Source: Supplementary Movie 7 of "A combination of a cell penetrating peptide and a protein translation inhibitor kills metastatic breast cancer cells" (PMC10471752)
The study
The authors work with NAF-1 44-67, a cell penetrating peptide derived from the human mitochondrial/ER membrane protein NAF-1 (CISD2). They apply it to cultured human breast cell lines, alone or together with the protein synthesis inhibitor cycloheximide (CHX), and measure cell death and cell behaviour.

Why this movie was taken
It is one of a set of nine movies in which three cell lines each receive the peptide, CHX, or both. This one shows MCF-10A, the non-cancer control breast epithelial line, with 15 µM peptide and no CHX. Grey is the transmitted-light image (the paper calls it phase contrast). Red is propidium iodide (PI), present in the medium, which the authors use as the marker of cell death; it stains cells whose membrane has lost its integrity. Single panel, live imaging on a BioTek Lionheart FX at 37 °C and 5% CO2. The printed clock (h:min:s) runs from 0:00:00 to 19:59:18. Scale bar 100 µm.

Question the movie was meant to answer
Do MCF-10A cells take up PI during about 20 h with the peptide, how many and when, and do their shape and movement change?

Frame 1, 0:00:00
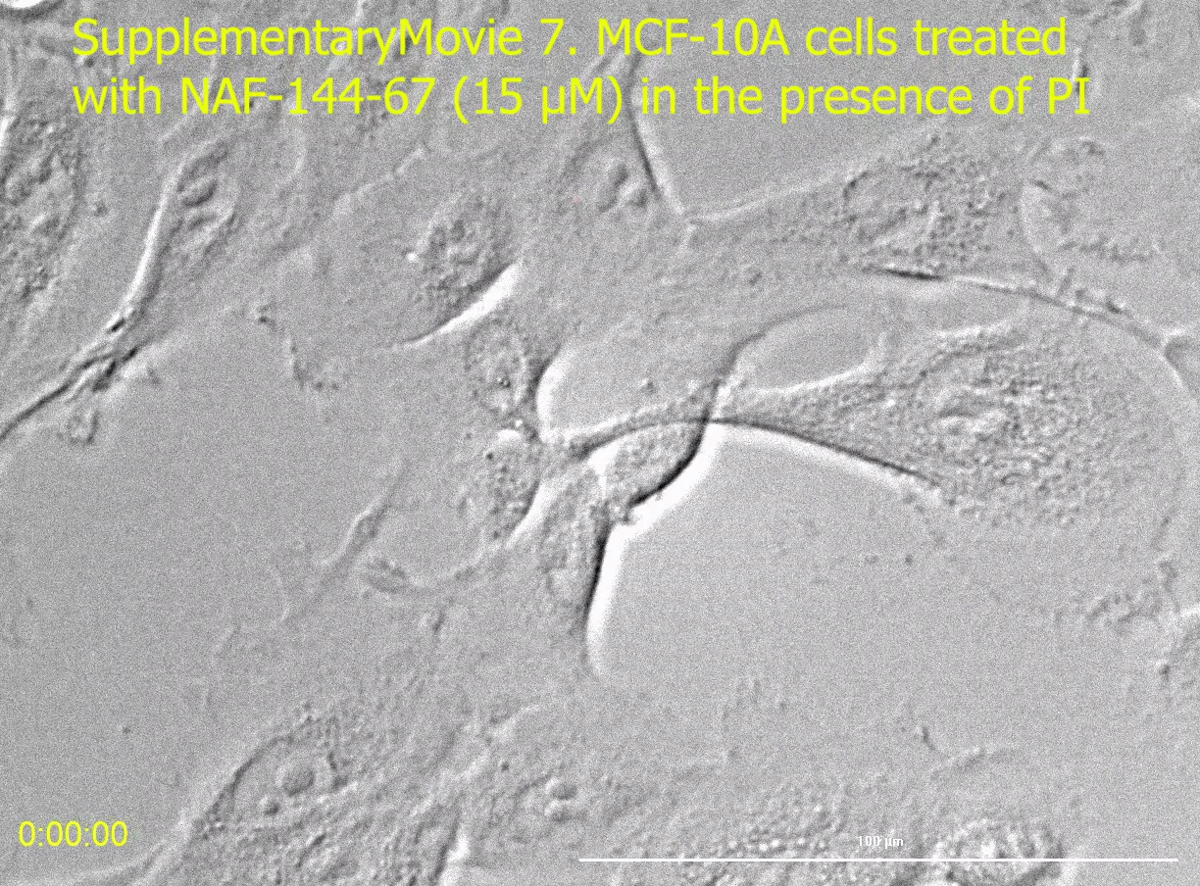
These MCF-10A cells, non-tumorigenic breast epithelial cells, are attached, thinly spread and apparently intact as the recording opens. Actomyosin pulls against adhesions to the dish and to neighbours, and this probably gives the smooth, concave free edges that border the cell-free gaps. A large cell sends a tapering extension about 50 µm long to a central cluster, where cell margins meet and overlap. Broad, thin lamellae surround thicker central regions packed with granules, probably organelles and vesicles, and several nuclei show distinct nucleoli. Such a sparse culture leaves epithelial cells room to spread and migrate, though one frame cannot show movement.

A healthy plasma membrane excludes PI; once it is breached, PI enters, binds nucleic acids and fluoresces strongly. No nucleus is clearly PI-positive here, and I see no obvious blebbing or shrunken, rounded corpses, so membranes are holding at this baseline. That does not rule out earlier damage inside the cells, because PI reports only loss of the membrane barrier.

The peptide derives from NAF-1, an iron-sulphur protein of the mitochondrial and ER membranes known from other work to influence calcium, iron and redox balance and autophagy. The experiment asks whether 15 µM of it makes these non-cancer cells leaky, or changes their shape and motility, over 20 h.

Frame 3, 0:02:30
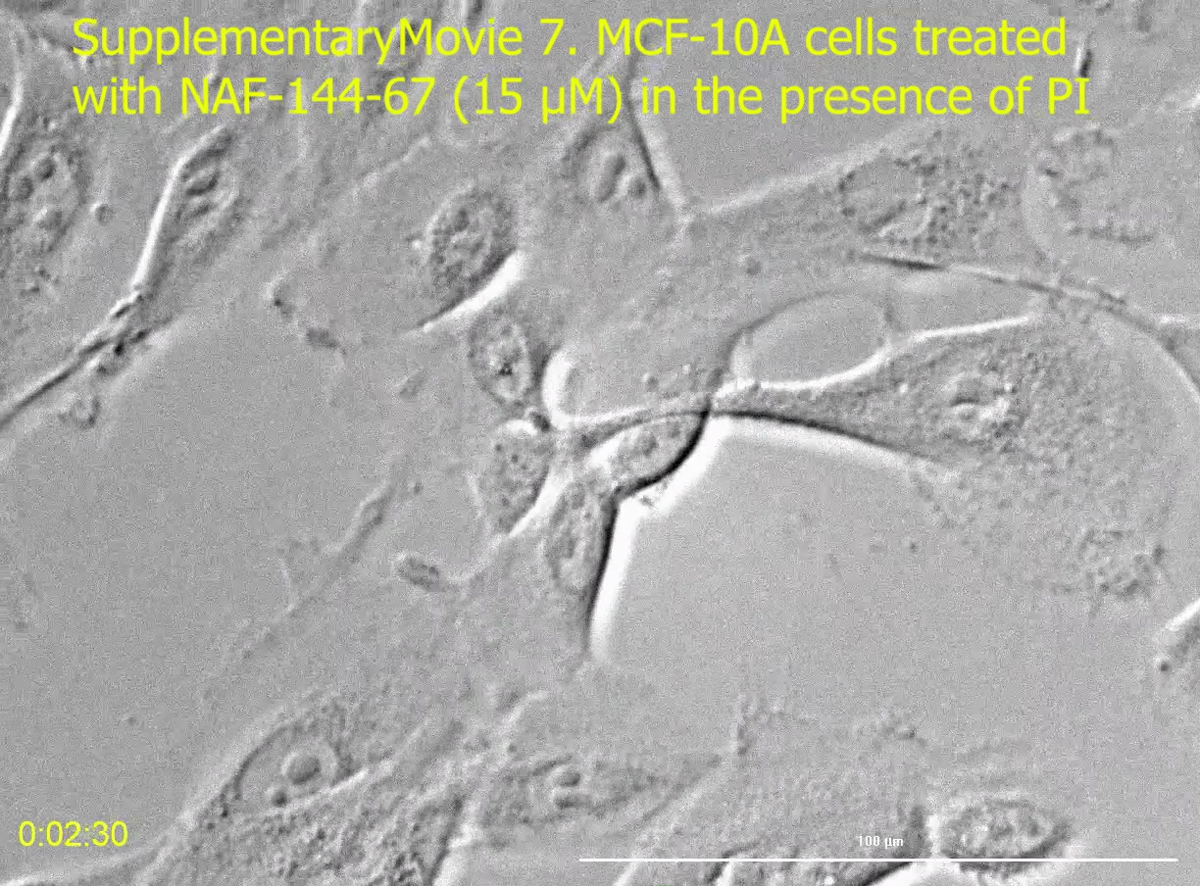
The cells are still intact and attached 2.5 min in, and their thin margins are already being remodelled. The upper-left cell's ragged margin and a small process tip below the central cluster have each shifted about 5 µm toward nearby cell bodies, while the cluster's long free edges stay nearly in place. This uneven movement argues against a stage shift and fits local retraction or ruffling. Underneath, actin turnover and myosin pulling, with adhesions letting go, are the probable drivers. Known from other work, spread epithelial cells do this routinely, so I would not credit the peptide without an untreated comparison.

Nuclei and nucleoli now stand out more clearly in several cells, but sharper focus explains this better than chromatin condensation, because it happens across the field and the nuclei do not obviously shrink.

No nucleus is clearly PI-positive, so the peptide has caused no detectable immediate membrane breach here; slower internal effects remain possible.

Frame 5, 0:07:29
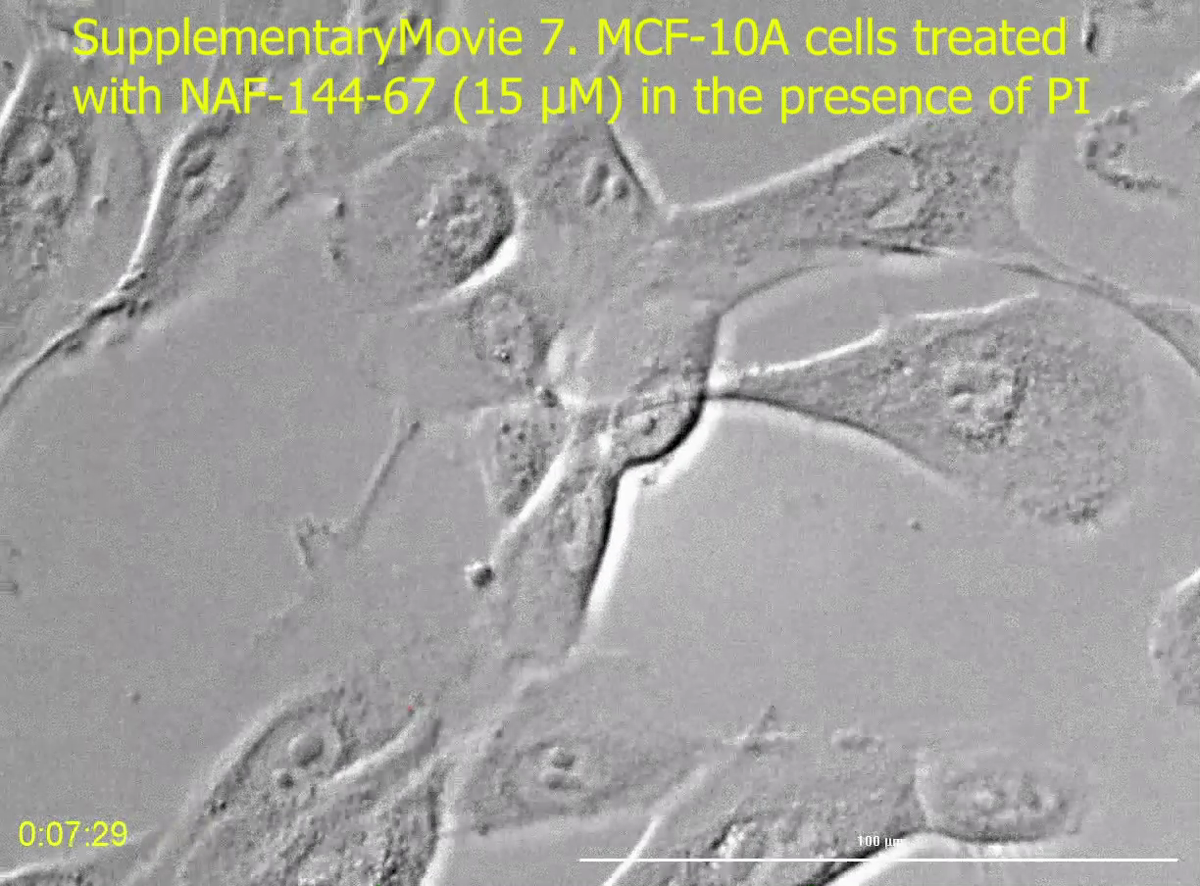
Several MCF-10A cells are now pulling in their thin margins together while their nuclei and thick centres stay nearly in place. The large cell right of the cluster draws its ragged far edge in by about 10 µm, ending with a smoother, rounder outline. Its thin bridge to the cell above narrows and then parts, so separate gaps merge into one. The process below the cluster shortens by a similar distance into a compact knob, and the upper-left cell's margin keeps retreating. The lamella left of the cluster leaves a thin strand, probably a retraction fibre still held by adhesions.

Myosin-driven contraction, with adhesions releasing, is the likely cause. Because so many cells retract, my earlier view of routine, local remodelling now looks too narrow, and a shared stimulus is plausible. Untreated MCF-10A cells in the paper's companion movie also draw in their fans by 7.5 min, so the peptide is not required. Handling, warming or the start of imaging is the likelier trigger, though a small peptide effect on top cannot be excluded.

No nucleus is clearly PI-positive, so the retraction is occurring without a detectable membrane breach.

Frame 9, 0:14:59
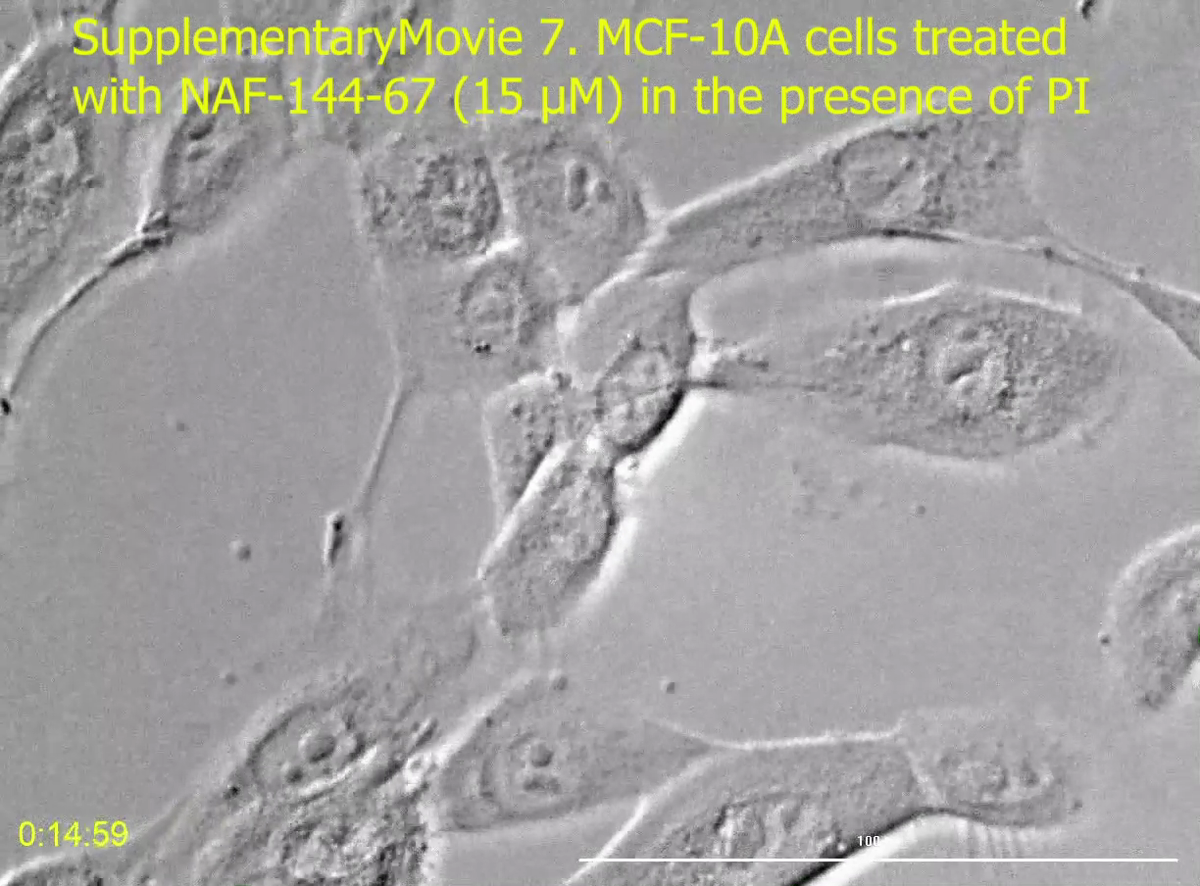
The retraction has spread and deepened, with most of it falling between about 10 and 12.5 min and slowing afterwards. The large cell right of the cluster loses its fan shape: its lower margin pulls in by about 10 µm and its broad extension collapses to a thin strand, leaving a compact oval still tethered to the cluster. The cluster's lowest cell draws away from its neighbour below, opening a gap, and the rounded cell above the cluster loses its left lamella. Fine parallel threads under the lower-right cells look like retraction fibres, which suggests that adhesions persist as the cell edges withdraw.

This pattern fits actomyosin contraction outpacing lamellipodial extension. Untreated MCF-10A cells in the companion movie collapse from fans to narrow spindles on the same schedule, also leaving thin strands, so a stimulus shared by both cultures explains it better than the peptide does. Nuclei show no obvious shrinkage, and I see no clear blebbing, so the cells look contracted rather than dying.

One PI-positive speck appears near the lower-left cells and is gone 2.5 min later, probably drifting debris; no nucleus is PI-positive.

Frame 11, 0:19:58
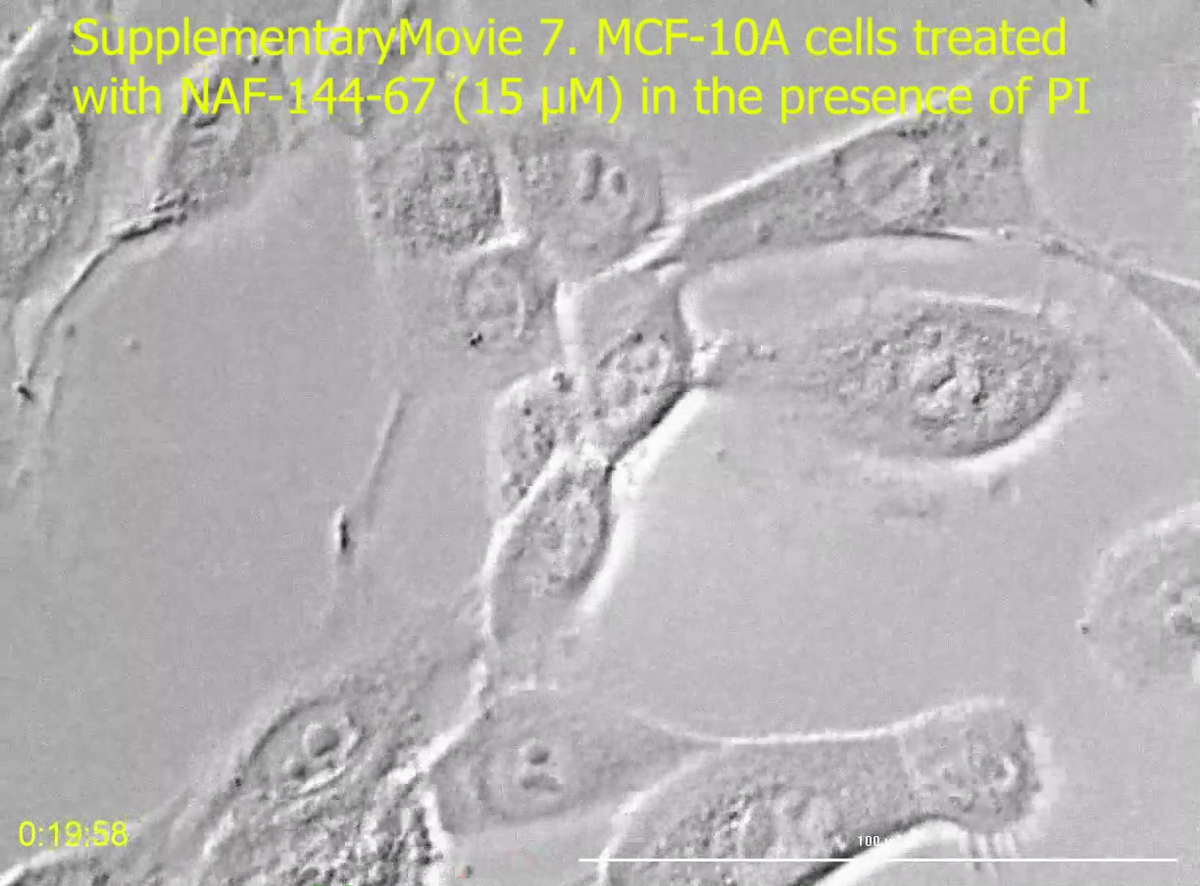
The MCF-10A cells are still contracting, but some are now protruding, so this is no longer simple collective withdrawal. The large cell right of the cluster draws its far edge in by about 8 µm, mostly after 17.5 min, while its nucleus moves a few micrometres toward the cluster. Its brighter, sharper rim suggests the cell is thickening as it shortens, still joined to the cluster by a thin sheet. The cell at lower right also withdraws its tip, leaving fresh spikes that look like retraction fibres.

Meanwhile, the cluster's lowest cell sends a thin extension down to its neighbour, apparently bridging the gap I described earlier, and the far-right cell advances its margin by about 5 µm. Actin-driven protrusion is therefore probably still working, which argues against general cytoskeletal collapse and fits cells reorganising or beginning to migrate.

Faint PI specks appear briefly but match no nucleus, so no membrane breach is detectable. Untreated cells in the companion movie are likewise still narrow at 20 min and begin to relax and spread by about 25 min, so nothing in this sequence yet points to the peptide.

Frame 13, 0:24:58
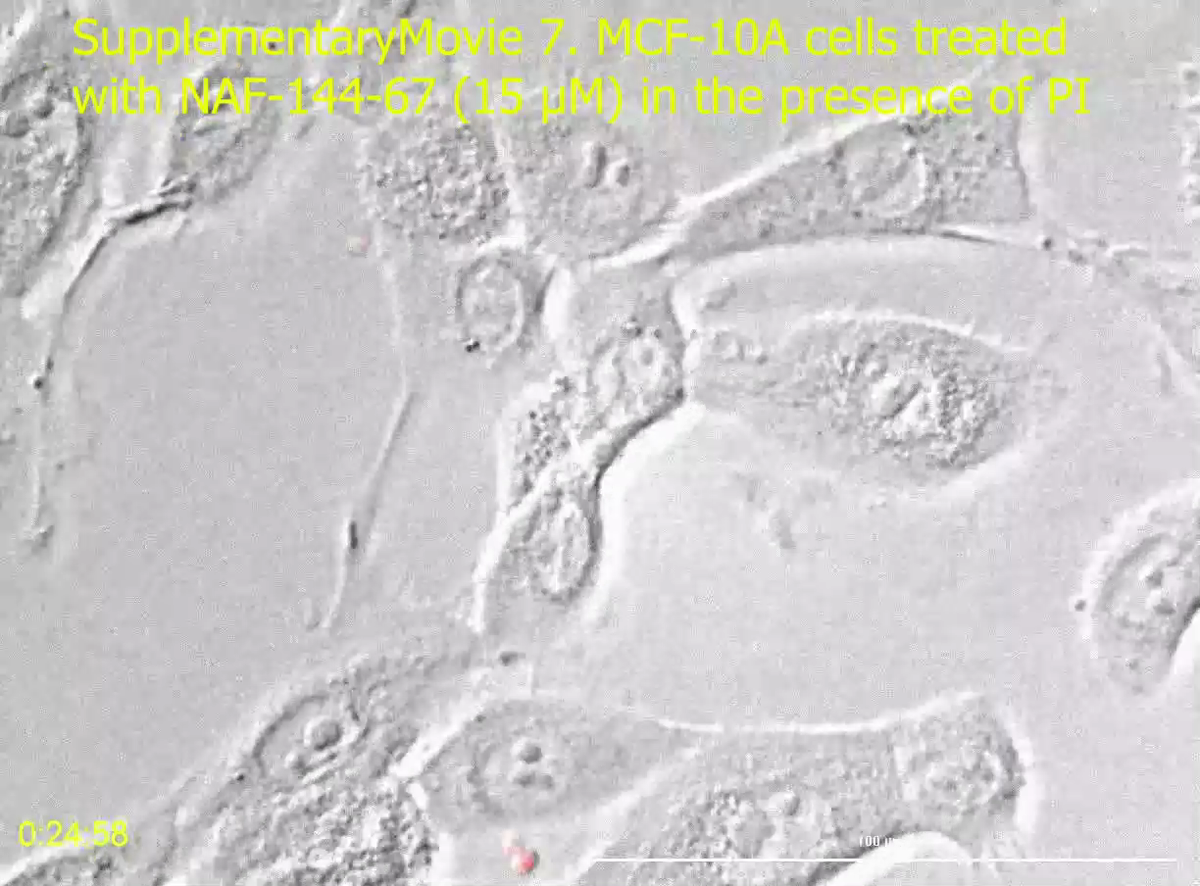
At least two MCF-10A cells are now moving their bodies rather than only pulling in their edges. In the large cell right of the cluster, the nucleus and granules shift about 7 µm toward the cluster while the far end withdraws, leaving a faint fringe. Its lower margin moves outward by roughly 5 µm and its rim loses its sharp shading, so the thickening I inferred earlier is probably giving way to respreading, although focus changes may contribute. In the far-right cell, the front holds nearly still as the nucleus moves inward and the rear comes into view.

Both patterns fit contraction drawing the nucleus and rear forward after adhesions release. The lowest cluster cell's link to its neighbour becomes indistinct, so that bridge may be temporary.

A PI-positive body about 5 µm across appears in the gap below the lower cells. It is much smaller than their nuclei and matches none, so it is probably dead-cell debris; the attached cells still exclude PI.

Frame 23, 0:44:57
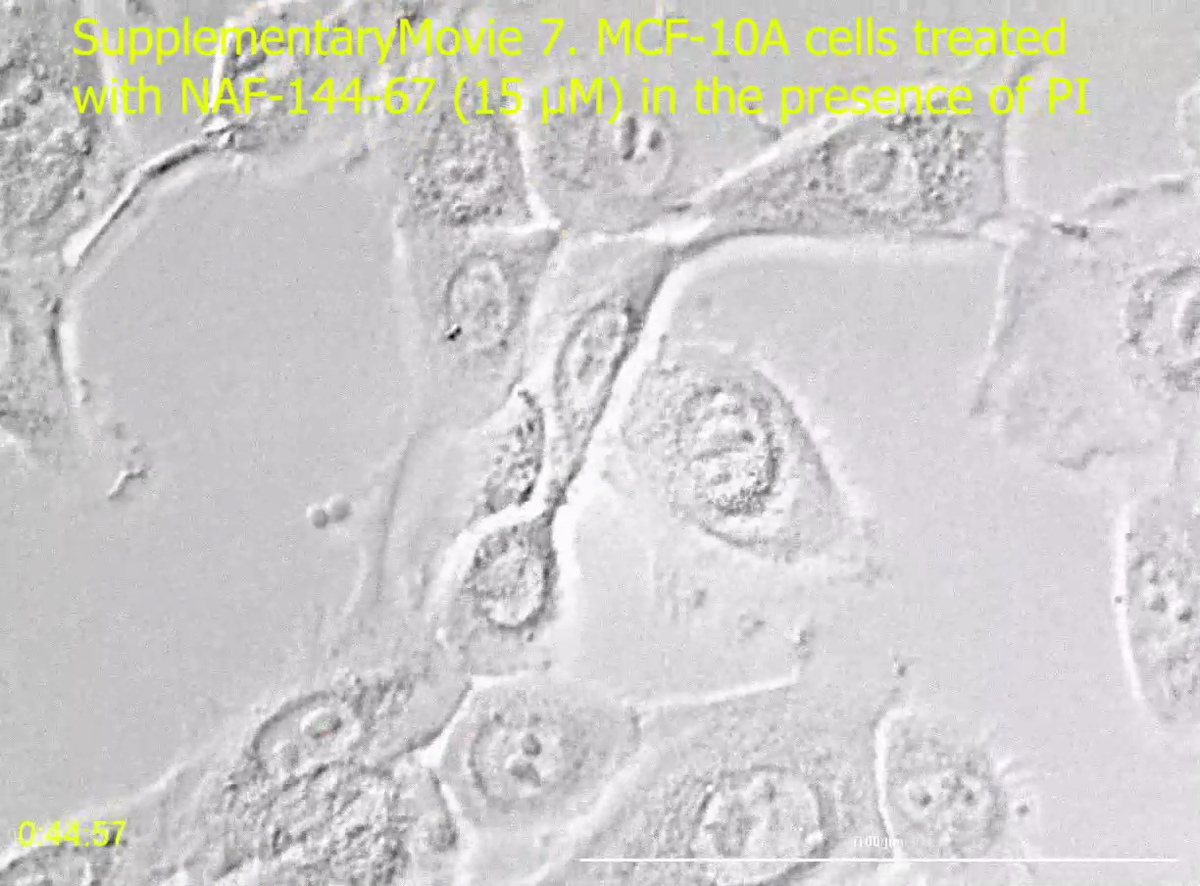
The retraction phase is giving way to migration and respreading. The large cell right of the cluster carries its nucleus about 30 µm toward the cluster, slowing near the end. It becomes compact by about 40 min while trailing fibres mark its rear, then flattens and extends a tapered tip away from the cluster. My earlier suggestion that it was already respreading was premature. Its persisting nucleoli and this renewed protrusion argue against mitotic or apoptotic rounding.

As its narrow tether disappears, the kinked cluster edge straightens and the adjoining cell elongates, which fits tension being released and redistributed along cortical actomyosin. Elsewhere, a lower cell pushes a thin lamella into the gap and an upper-right cell advances a broad, ragged one. Branched-actin assembly probably drives these fronts, so the cells can still mount active motility with peptide present.

The PI-positive body changes position from frame to frame and then disappears, supporting debris; no attached cell's nucleus is PI-positive.

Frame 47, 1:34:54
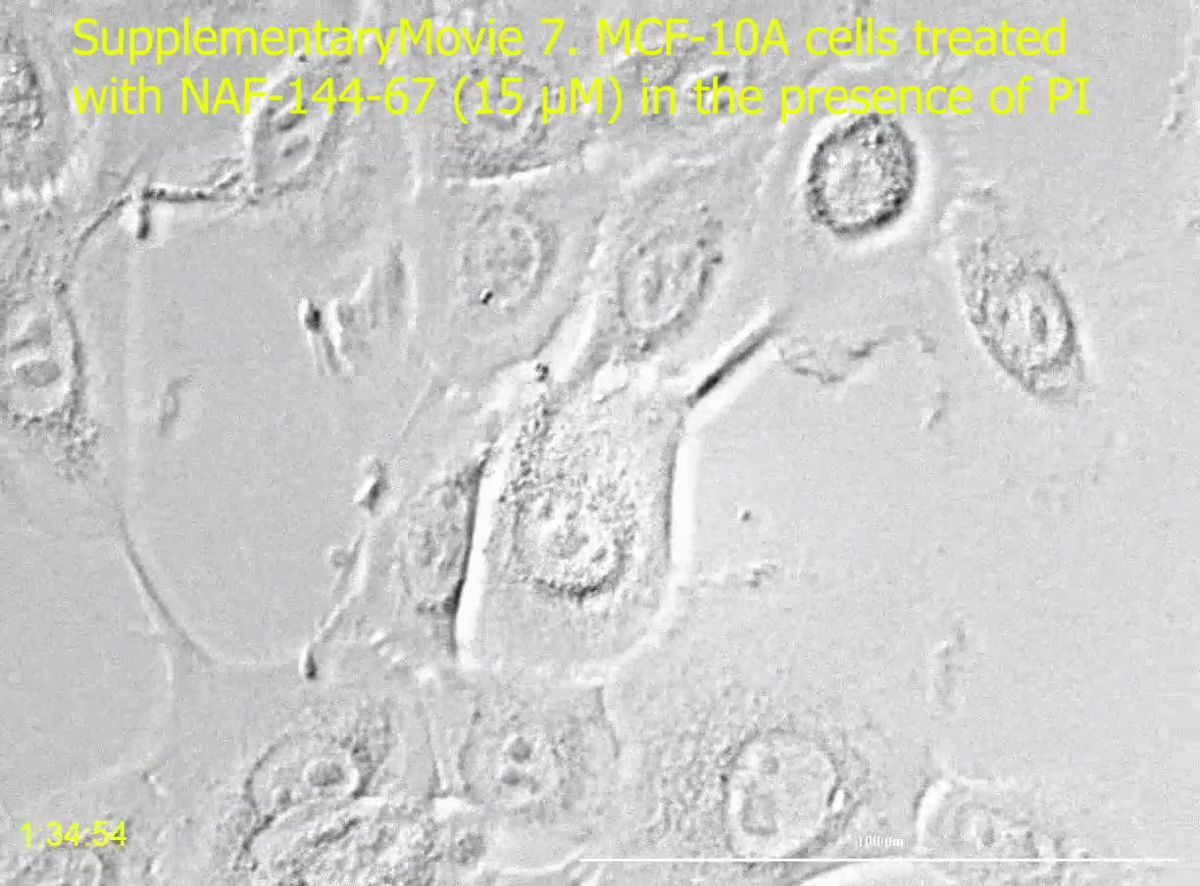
The large cell has completed its move to the cluster and now behaves as part of it. It drops its outward tip within about 10 min, broadens, and meets the cluster's edge by about 1:03. The sharp boundary between them then softens as the neighbouring cell spreads, suggesting that adhesions replace a free contractile edge. Its nucleus travels about 30 µm overall, while the small cell beside it shifts and lengthens, probably pushed or pulled through their contact.

Elsewhere, thin lamellae now enclose and narrow the gap left of the cluster, the far-right cell moves inward by about 25 µm, and a cell below it migrates out of view. This supports recovery of motility, with the peptide still present.

The spread upper-right cell draws in from about 1:10 and rounds up by 1:27. Mitotic entry is plausible, but I see no chromosomes or division, so contraction or early death remains possible. No nucleus, including this one, is PI-positive.

